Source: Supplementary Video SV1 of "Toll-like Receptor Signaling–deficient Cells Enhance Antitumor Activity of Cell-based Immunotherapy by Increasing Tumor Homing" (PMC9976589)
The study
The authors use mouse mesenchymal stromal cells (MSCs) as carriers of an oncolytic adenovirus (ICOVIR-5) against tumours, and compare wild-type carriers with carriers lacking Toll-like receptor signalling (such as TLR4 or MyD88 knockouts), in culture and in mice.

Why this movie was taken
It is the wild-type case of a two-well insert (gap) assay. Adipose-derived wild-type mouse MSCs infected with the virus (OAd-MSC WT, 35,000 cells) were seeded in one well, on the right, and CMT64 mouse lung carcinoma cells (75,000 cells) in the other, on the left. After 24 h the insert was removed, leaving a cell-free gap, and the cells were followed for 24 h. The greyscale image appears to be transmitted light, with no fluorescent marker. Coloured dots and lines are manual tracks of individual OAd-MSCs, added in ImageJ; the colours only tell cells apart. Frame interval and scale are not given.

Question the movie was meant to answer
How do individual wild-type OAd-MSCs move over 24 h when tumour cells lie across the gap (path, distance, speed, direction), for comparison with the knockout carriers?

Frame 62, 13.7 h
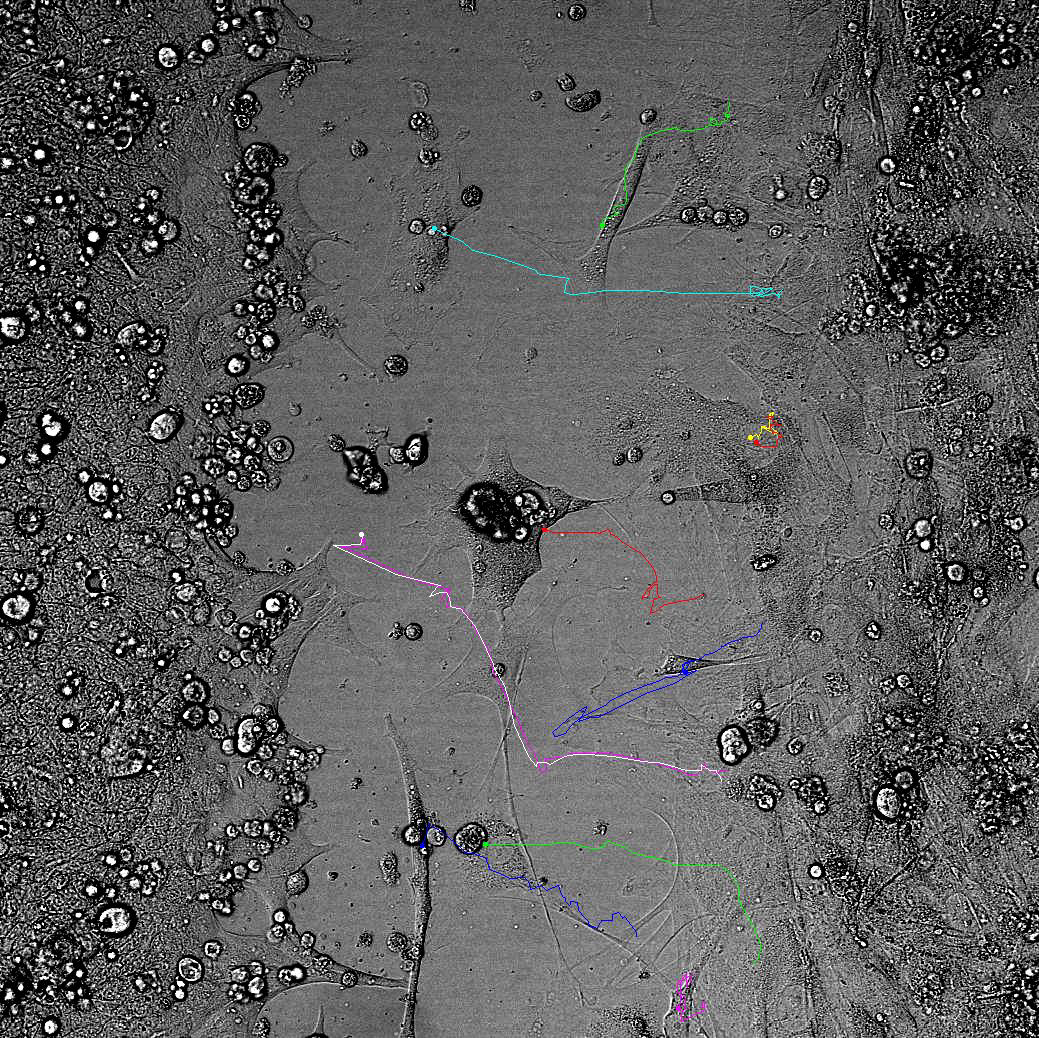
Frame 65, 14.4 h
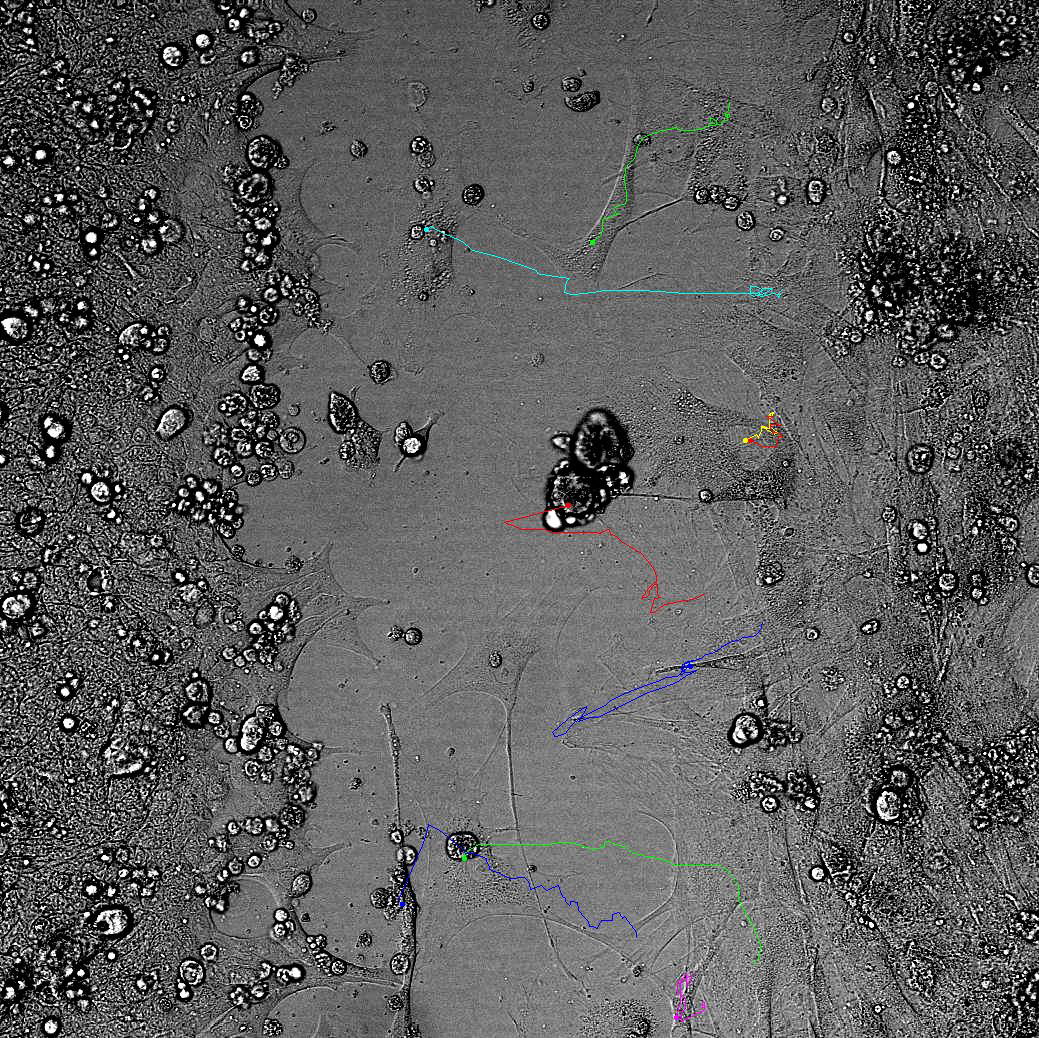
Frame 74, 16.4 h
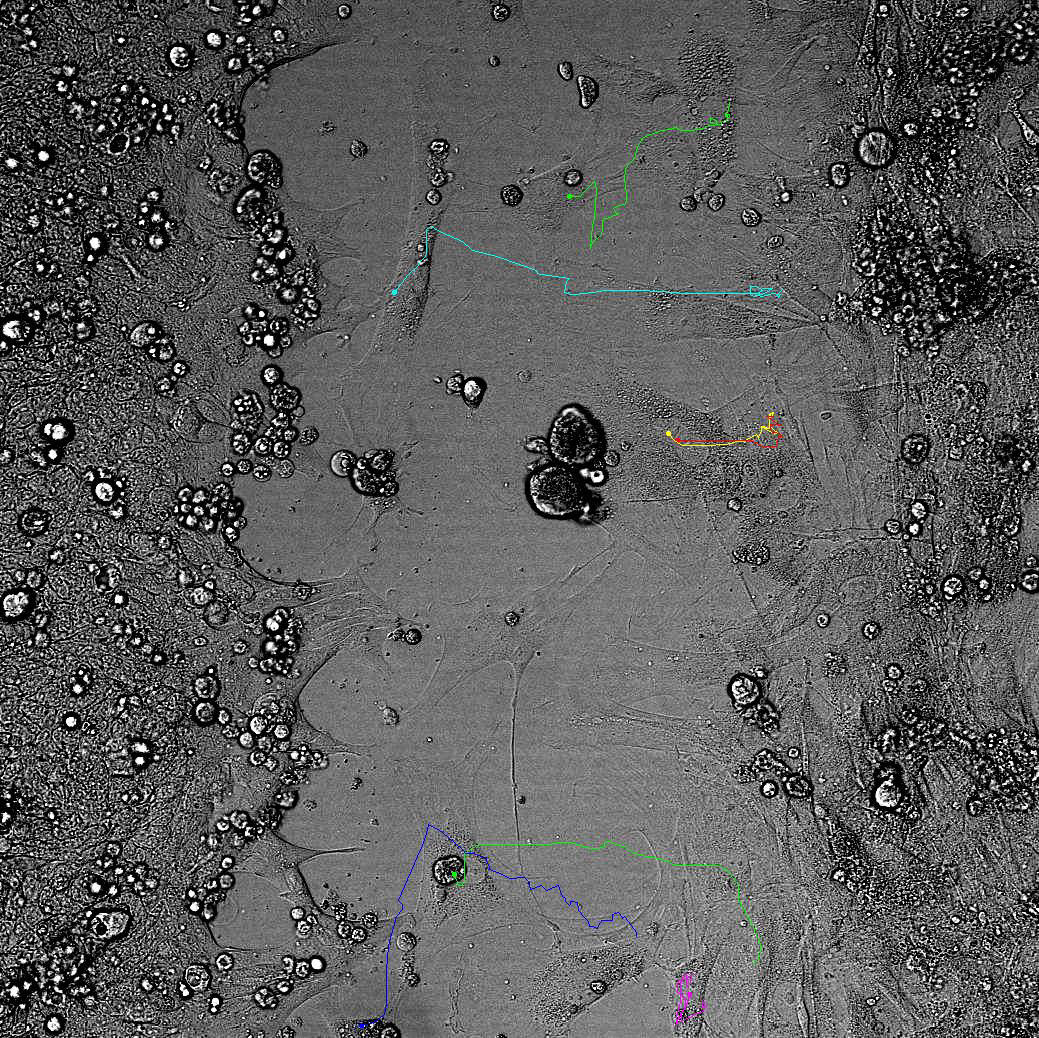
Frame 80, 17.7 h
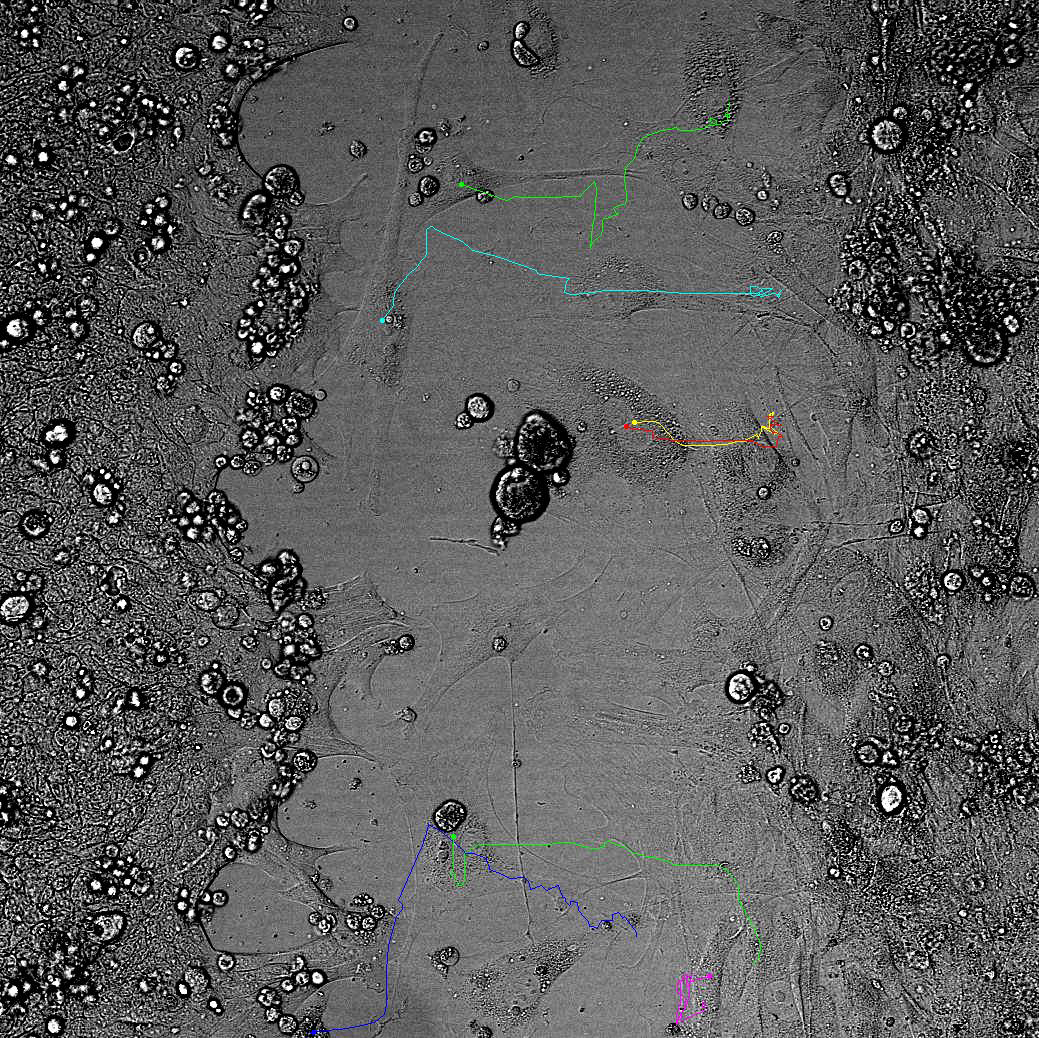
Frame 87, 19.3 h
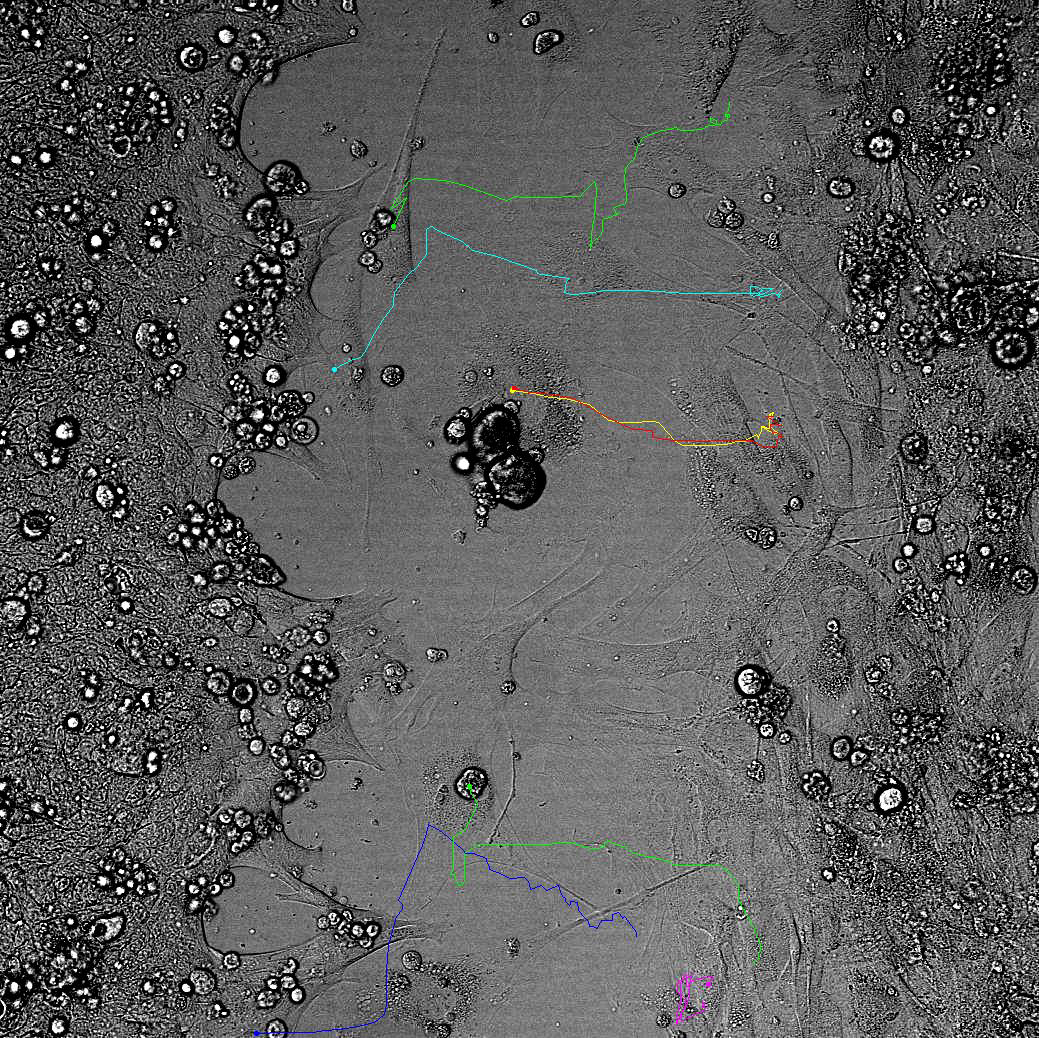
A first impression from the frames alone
A long-stationary MSC sets off toward a neighbour just after it collapses, then stops on reaching it. The broad granular MSC barely moves for about 14 h. It starts a steady, nearly direct run at about 14.6 h, roughly half an hour after the neighbour ahead rounds up at 13.5 to 14.1 h. It reaches the dark bodies at about 19 h, spreads around them and then only jitters until 24 h. MSCs are known to take up apoptotic cells, so a signal from a dying neighbour is possible. Release of contact inhibition when the neighbour withdrew, or chance timing, would also explain it. One event cannot separate these.

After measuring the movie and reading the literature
Spreading cell moves after its tethered neighbour collapses
In one event, a carrier cell that had barely moved for about 14 hours set off into the gap half an hour after a neighbour joined to it by a thin strand rounded up, but its front was already advancing and already beside the collapsed cell, and four other late runs that we checked had no collapsing cell ahead.

One event cannot show cause, and the tests that could (killing a cell, cutting the strand, death dyes) are not possible here. What follows is one event plus four comparison runs.

The timing the first reader noticed is real. A broad, granular mesenchymal stromal cell (MSC) keeps its nucleus almost in place (27 px net over 12 h), then travels 217 px in about 4.5 h, nearly straight. It leaves its old position for good at 14.8 h, after the neighbour withdraws at 13.7-13.9 h and is round by 14.1 h.

The story built on that timing does not hold. First, a thin strand joins the cells before the collapse, from about frame 53-56. Second, the rounding mass moved about 80 px toward the granular cell and came to lie beside its front. Contact therefore dates from the collapse, not from 19 h; afterwards nucleus and rear catch up as the whole cell moves into the gap. Third, the front was already advancing between 10 and 13.5 h, though this measurement is noisy. The fastest phase comes at 18.4 h. The large dark body was there from the first frame, and no uptake is seen.

Delayed runs also occur without a collapsing MSC just ahead: 4 of 4 inspected. These are two cells in this movie, one in SV3 and one in SV2. Their peak speeds here reach 74 and 80 px/h. This run, about 0.55 um/min on my scale estimate, is near the paper's mean.

Why it started is open. Release of space or tension by a connected neighbour is my leading explanation: in SV3 a similar cell runs about an hour after a taut process in front withdraws. But that pattern is clear in only 1 of the 4 comparisons, the SV3 process may be the cell's own, and in the main event the strand outlasts the start. Chance within ordinary gap invasion is almost as likely. The heading cannot decide, because the collapsed cell lay on the way into the gap. Whether it died is inferred from 10 h of rounding.

The nearest paper I opened shows that free space alone moves the edge of an epithelial sheet; contact inhibition and tension across contacts are established. What is left as new is one example in carrier MSCs. The source paper pools tracks and does not describe the event; its still is earlier. A caution: yellow and red tracks follow one visible nucleus, so tracks may not equal cells.

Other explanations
1. Chance timing within ordinary invasion (about 0.4). For: delayed runs at similar speed occur without a collapse ahead, 4 of 4 inspected; cyan leaves at 8.7 h and peaks at 74 px/h, top green peaks at 80 px/h. Against: the delay is only 0.5-0.7 h. A chance rate was not computed.
2. Attractive signal from a dying neighbour (about 0.08). For: order in time, heading toward the mass, nucleus stopping near it. Against: front advancing before and touching at rounding; the mass lay on the way into the gap, so heading cannot separate the ideas; speed peaks 4 h later; no uptake seen.
3. Mechanical drag by the recoiling neighbour (about 0.02). Against: the recoil went toward the granular cell and the strand looked slack at frames 66-68.
4. Tracking artefact (rejected): nucleus, granules and rear all move.
The remainder (about 0.05) is causes not listed. Neighbour death is inferred: it stayed round for 10 h without dividing or respreading; no death marker.

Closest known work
PMC3167843 (opened, passages): nearest. In an epithelial sheet freed without cell damage, free space alone induces movement, mainly at the leading edge; sheets retract when contacts break, showing tension; adding lysate or peroxide was tested and peroxide inhibited movement. Same: edge movement into freed space without needing a damage signal. Differs: enzyme-cleared epithelial sheet; here one virus-carrying MSC and one spontaneous collapse.
PMC4761371 (opened, passages): contact inhibition of locomotion, with contact suppressing protrusion, tension across contacts and recoil on separation. Differs: there cells move apart.
PMC10349065 (opened, passages): MSCs engulf apoptotic cells supplied to them. Differs: no run to a corpse in the passages read; no uptake seen here.
PMC12528690 (opened, passages): retracting apoptotic cells leave footprints that macrophages engulf. Differs: no MSC run.
PMC4509518 (search snippet only): fibroblast speed falls with number of contacts.
New here: only this single example in oncolytic-virus carrier MSCs.

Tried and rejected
Debris segmentation switches to another object at frames 72-78 and from 88 on; only frames 56-70 and 80-86 were used. Automatic front position is noisy by tens of px; only the trend is used. First trackers on cyan and green failed from wrong starts and were redone (its first top-green and SV3-yellow positions are unreliable). The redo failed on SV3 green, so checks are used. Engulfment was looked for and not seen. Contact release as a general trigger was tested in 4 comparison runs and found clearly in only 1, so its probability was lowered.

